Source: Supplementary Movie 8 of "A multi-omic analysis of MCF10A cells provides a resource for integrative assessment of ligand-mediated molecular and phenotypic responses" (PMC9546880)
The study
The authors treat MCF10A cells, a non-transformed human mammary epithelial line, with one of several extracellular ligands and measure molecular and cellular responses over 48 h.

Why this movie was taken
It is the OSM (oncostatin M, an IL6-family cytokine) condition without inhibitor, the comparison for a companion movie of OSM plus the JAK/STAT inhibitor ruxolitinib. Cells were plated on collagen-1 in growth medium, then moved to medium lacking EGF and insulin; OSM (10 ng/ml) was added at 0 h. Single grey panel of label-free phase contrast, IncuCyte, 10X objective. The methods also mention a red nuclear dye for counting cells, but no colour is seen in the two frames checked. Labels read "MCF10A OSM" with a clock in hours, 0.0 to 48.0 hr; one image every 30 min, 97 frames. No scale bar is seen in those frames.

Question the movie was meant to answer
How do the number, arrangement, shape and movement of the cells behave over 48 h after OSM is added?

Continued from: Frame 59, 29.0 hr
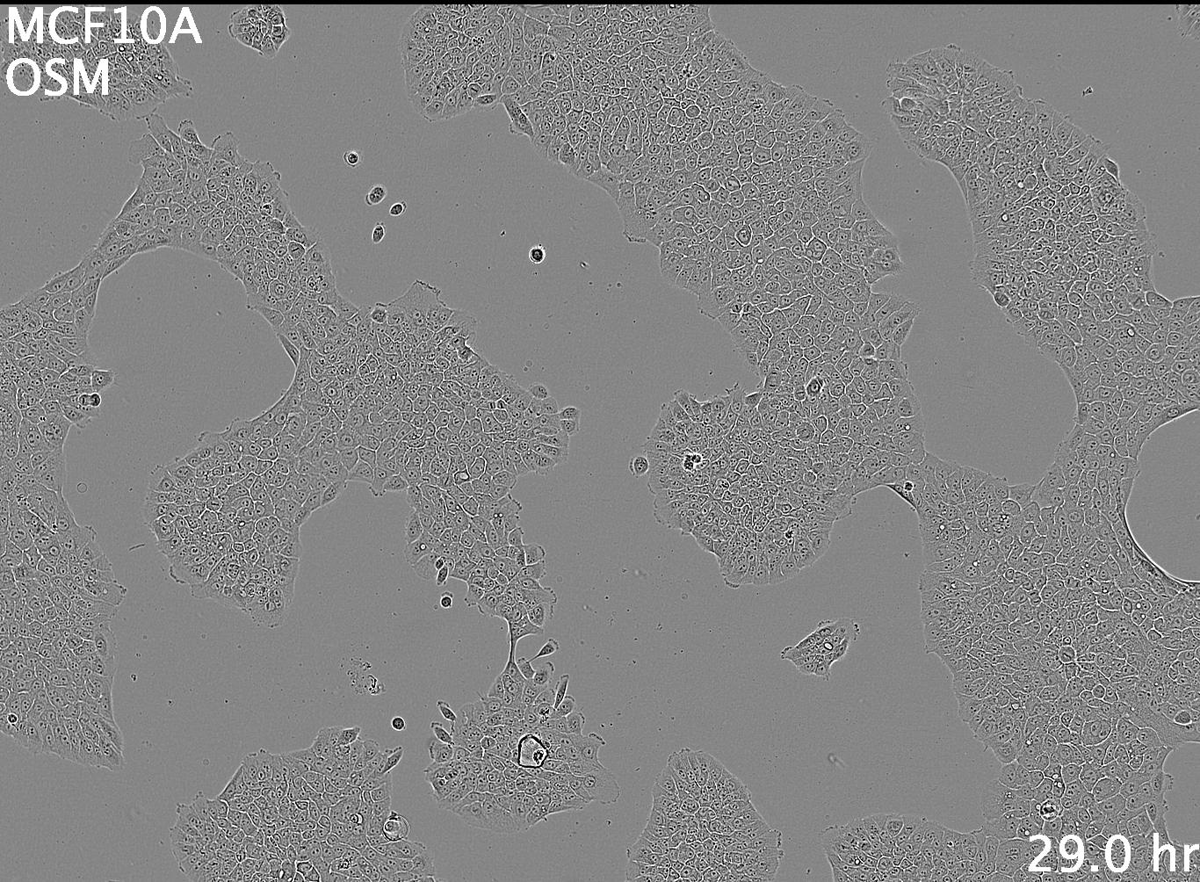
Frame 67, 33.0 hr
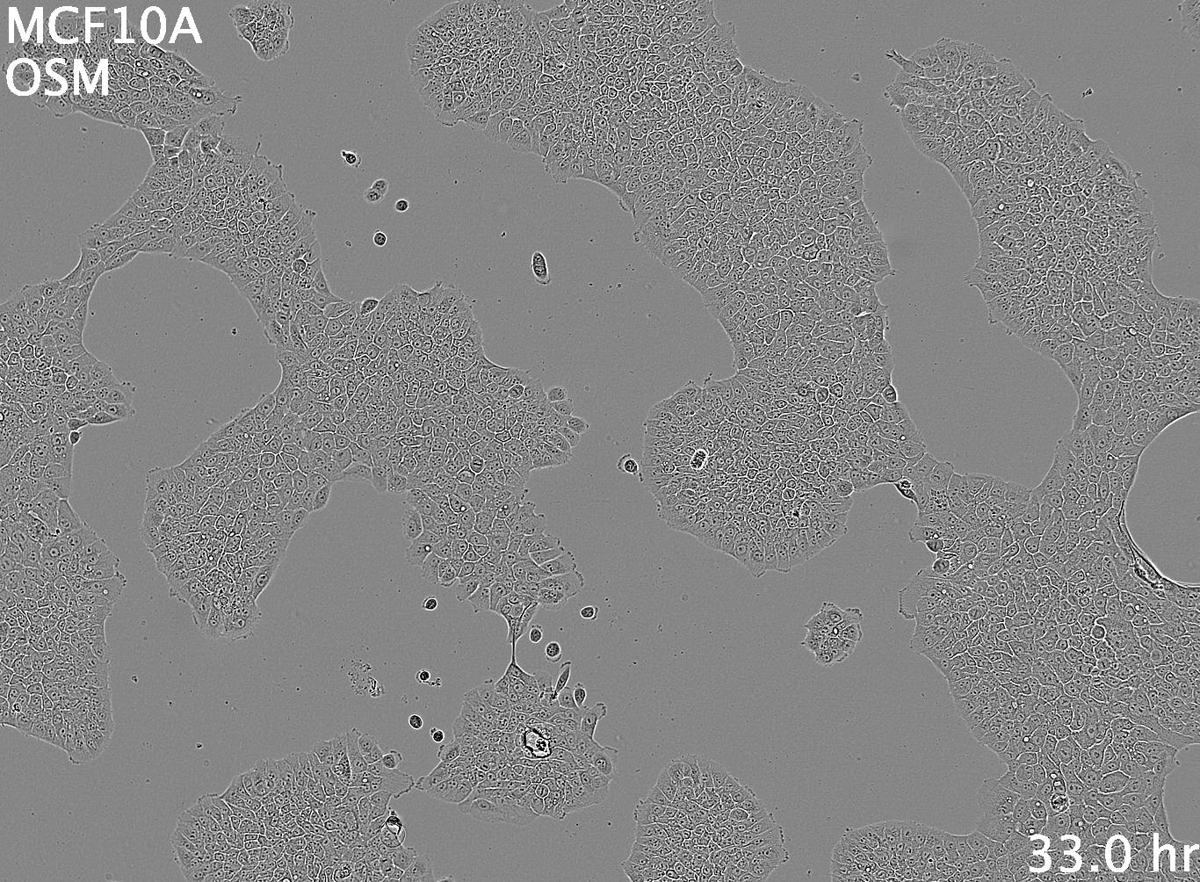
The MCF10A sheets are still becoming more cohesive along broad fronts, while cells around the weakest bridge let go. The upper-left strand fuses broadly with the island above it, the central sheet's right edge loses its notches, and the elongated isolated cluster draws into a compact group by 31.0 h, as cadherin adhesion and shared contraction would produce. The lower-left island also sends out a thin process that appears to touch the lower island again at 33.0 h.

The left-central island's bridge narrows from a cord to a thread but holds. Nearby, spindle cells at the lower island's edge detach and round, and a cell leaves the left-central island by 32.5 h. Most stay single, so weakened adhesion explains these cells better than mitosis. The extra round cells are therefore not evidence of proliferation; whether they survive is unclear.

In the right-central island, clustered clear vesicles give way to one body, which would fit vacuoles fusing or filling. None of this isolates OSM's effect.

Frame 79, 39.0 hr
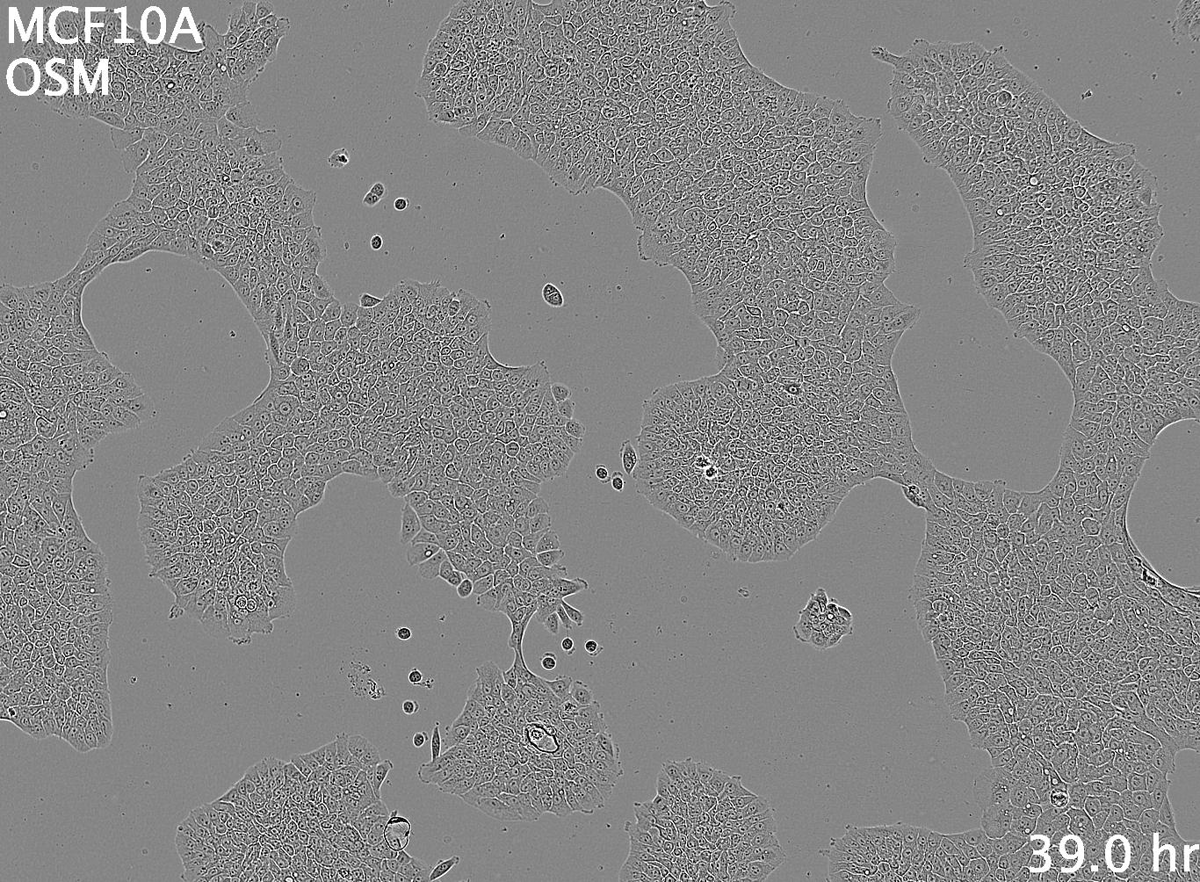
The MCF10A sheets now largely hold their ground, smoothing their borders rather than spreading far, which fits cohesive colonies whose shared actomyosin tension restrains the edge cells. The right-hand sheet fills the ragged notch below its bridge, and the upper-left island extends modestly. Cells look tightly packed in the central island, so some growth may be raising density rather than area, though this needs counting.

The bridge below the left-central island reverses its thinning: cells draw into it by 35.0 h, and the thread becomes a sturdier cord, probably reinforced from both ends. The lower-left island's contact does not hold, and its process is gone by 34.0 h. Spindle cells peel from the left-central edge by 37.0 h. Several released cells stay round on bare collagen for hours, which argues against mitosis, but not death. One round cell beside the central island does become two by 38.0 h.

The isolated compact group draws in further, becoming brighter and probably thicker. The central island's body breaks up after 37.0 h as the lower-left one swells, again suggesting vacuole turnover.

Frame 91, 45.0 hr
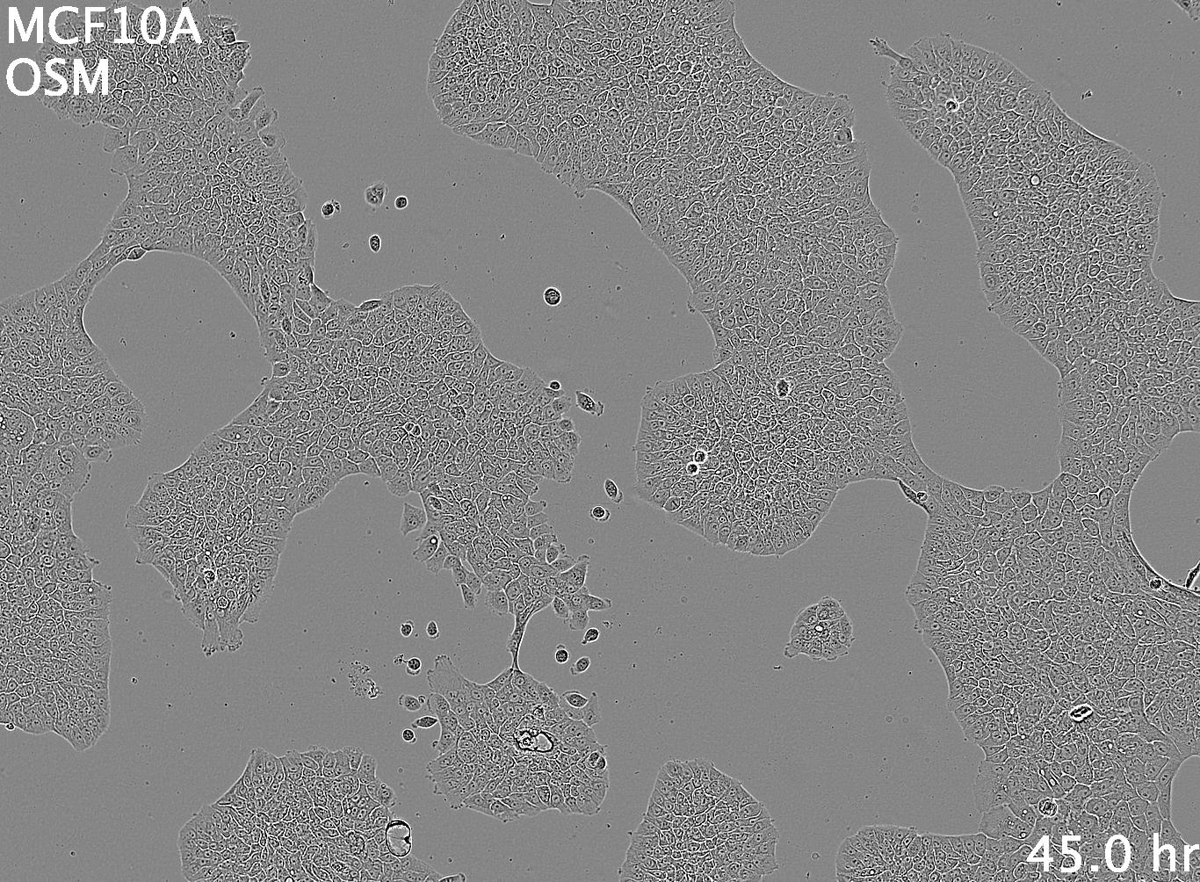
The MCF10A sheets are mostly holding or slightly retracting their borders while some edge cells become independent. The upper central sheet pulls in a corner on its left side, and the right-hand sheet's margin smooths, as shared actomyosin tension and firm cadherin contacts would produce. In contrast, the left-central island's lower lobe and the upper-left strand's right margin become looser, with spindle and round cells separating from their neighbours. The bridge below that lobe holds, although its lower end narrows.

Released cells are not simply dying: a round one left of the bridge becomes two by 40.0 h, and the likely daughters move apart without docking. A single cell also leaves the central island's side and crosses to the left-central edge by 43.0 h. These cells therefore can stay motile, and at least one can probably divide.

The isolated compact group flattens again after 41.0 h, so its compaction was reversible. The lower-left body swells while the lower island's long-lasting one breaks into smaller vesicles, again suggesting vacuole turnover.

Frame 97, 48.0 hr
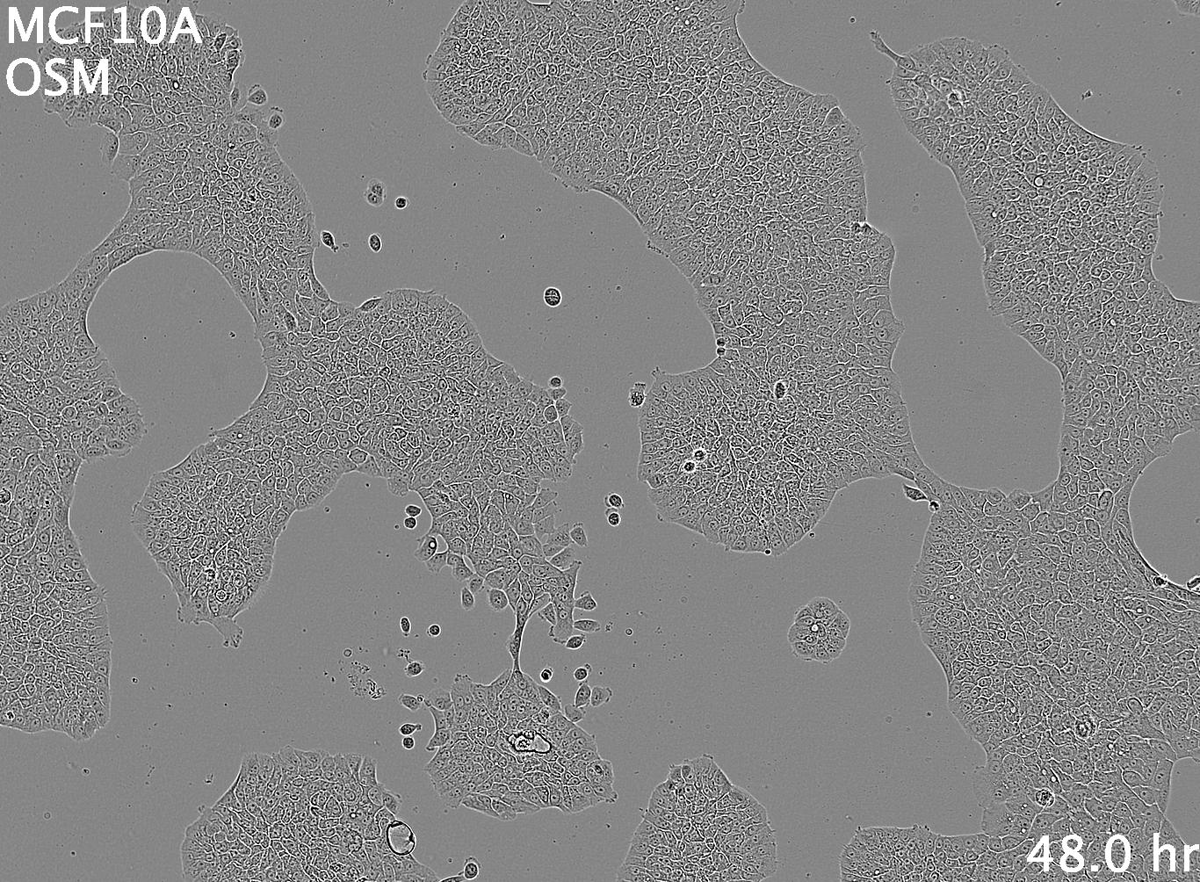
The MCF10A cells end the 48 h as broad, cohesive sheets that have stopped advancing, covering about 60% of the collagen since 40 h, while loose cells remain motile and divide. The round cell right of the bridge becomes two at 46.0 h. A spread cell at the left-central lobe's left edge is replaced by a round pair by 48.0 h, probably daughters. A spindle cell from the left-central edge rounds at 46.5 h, elongates again and reaches the right-central island by 48.0 h without splitting, so released cells can find new neighbours.

The left-central island's lower tip retracts, and the compact group tightens into a rounded cluster again, as reversible actomyosin contraction would produce. The bridge holds. In the right-hand sheet a large cell is rounded at 45.0 h and flat again by 45.5 h, so oversized cells probably still enter mitosis at this stage.

Overall, scattered islands and strands fused into packed sheets, with divisions continuing without added EGF or insulin. OSM could support both through JAK/STAT, but that needs cell counts plus the ruxolitinib and no-ligand comparisons.

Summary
MCF10A cells crawl on collagen-1 by protrusion and probably hold together through cadherin junctions coupled to contractile actomyosin. OSM should act through gp130 receptors, JAK and STAT3, none of which is visible here. At 0 h the cells form flat islands, stretched strands and many singles or pairs covering about 38% of the collagen. By 8 h they cover about 50%, chains have widened into compact groups and many isolated cells have docked, a process already under way in the first hours. Spreading then slows sharply. Between 9.5 and 17.5 h whole islands fuse, while narrow bridges thin or snap, as expected if tension concentrates on few junctions. Rounded cells jump from about 40 to about 75 between 15 and 16 h, and some of them clearly divide. By 29 h a few large, smooth-edged sheets hold most cells. Coverage creeps from about 56% at 29 h to 60% at 40 h, then stops although bare collagen remains, and interior cells look smaller and more crowded. Around one bridge cells instead loosen, crawl singly and sometimes divide.

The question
The movie answers this partly. It shows arrangement clearly: scattered islands and singles (0 h) become compact groups (8.5 h), fused islands (16 h) and broad sheets (29 and 48 h), and the sheets' edge length per area falls by more than half. Shape shifts from spindle and stretched to tightly packed polygons. Movement is mainly collective, with early spreading, docking and fusion, then near-stationary margins, except for loose cells around the bridge. Cell number almost certainly rises, since sheets grow and crowd and pairs form at 15.0, 24.0, 38.0 and 46.0 h, but cells were not counted here, and some cross the field's edges. Cause needs the companion movie. With ruxolitinib the cells spread about as much in the first 8 h, but stay in a spiky, branched network whose edge length per area falls only by a fifth. Compact fusion therefore probably depends on JAK signalling and early spreading does not, though this is one field each. In other experiments OSM tightened MCF10A clustering and raised cell number modestly over the PBS control (PMC12496203), and it drove collective migration (PMC13720081).

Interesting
Sheets stall while crowding inside. In the EGF movie, which starts much sparser, coverage keeps rising to 48 h, so time in culture alone need not stop the edges. Contractile tension or contact inhibition may restrain them, or growth signals may be fading. The stall is measured, its cause is not known. Track cells, measure density and edge speed, then inhibit myosin II or block E-cadherin.

One region loosens while neighbouring sheets stay smooth. From about 30 h spindle and round cells leave around the bridge, and some survive and divide. This could reflect locally weak junctions, poor collagen or a variant subpopulation. The shedding is clear, but it is one site in one field. Stain for E-cadherin, vimentin and pSTAT3 there, and check replicate wells for recurrence.

A few very large, flat cells, some apparently with several nuclei or many vesicles, round into dark spheres for about one to two hours and flatten again, as in the right-hand sheet from 3.0 to 6.0 h and at the left edge from 11.5, 18.0 and 19.5 h. They are probably polyploid cells in slow mitosis, and one opened a gap between two groups as it rounded. That they are cells is fairly certain, their ploidy and division are not. The clear bodies that persist for many hours are different, probably vacuoles, engulfed cells or blisters. Image a nuclear and a membrane dye together, with z-stacks, to tell these apart.

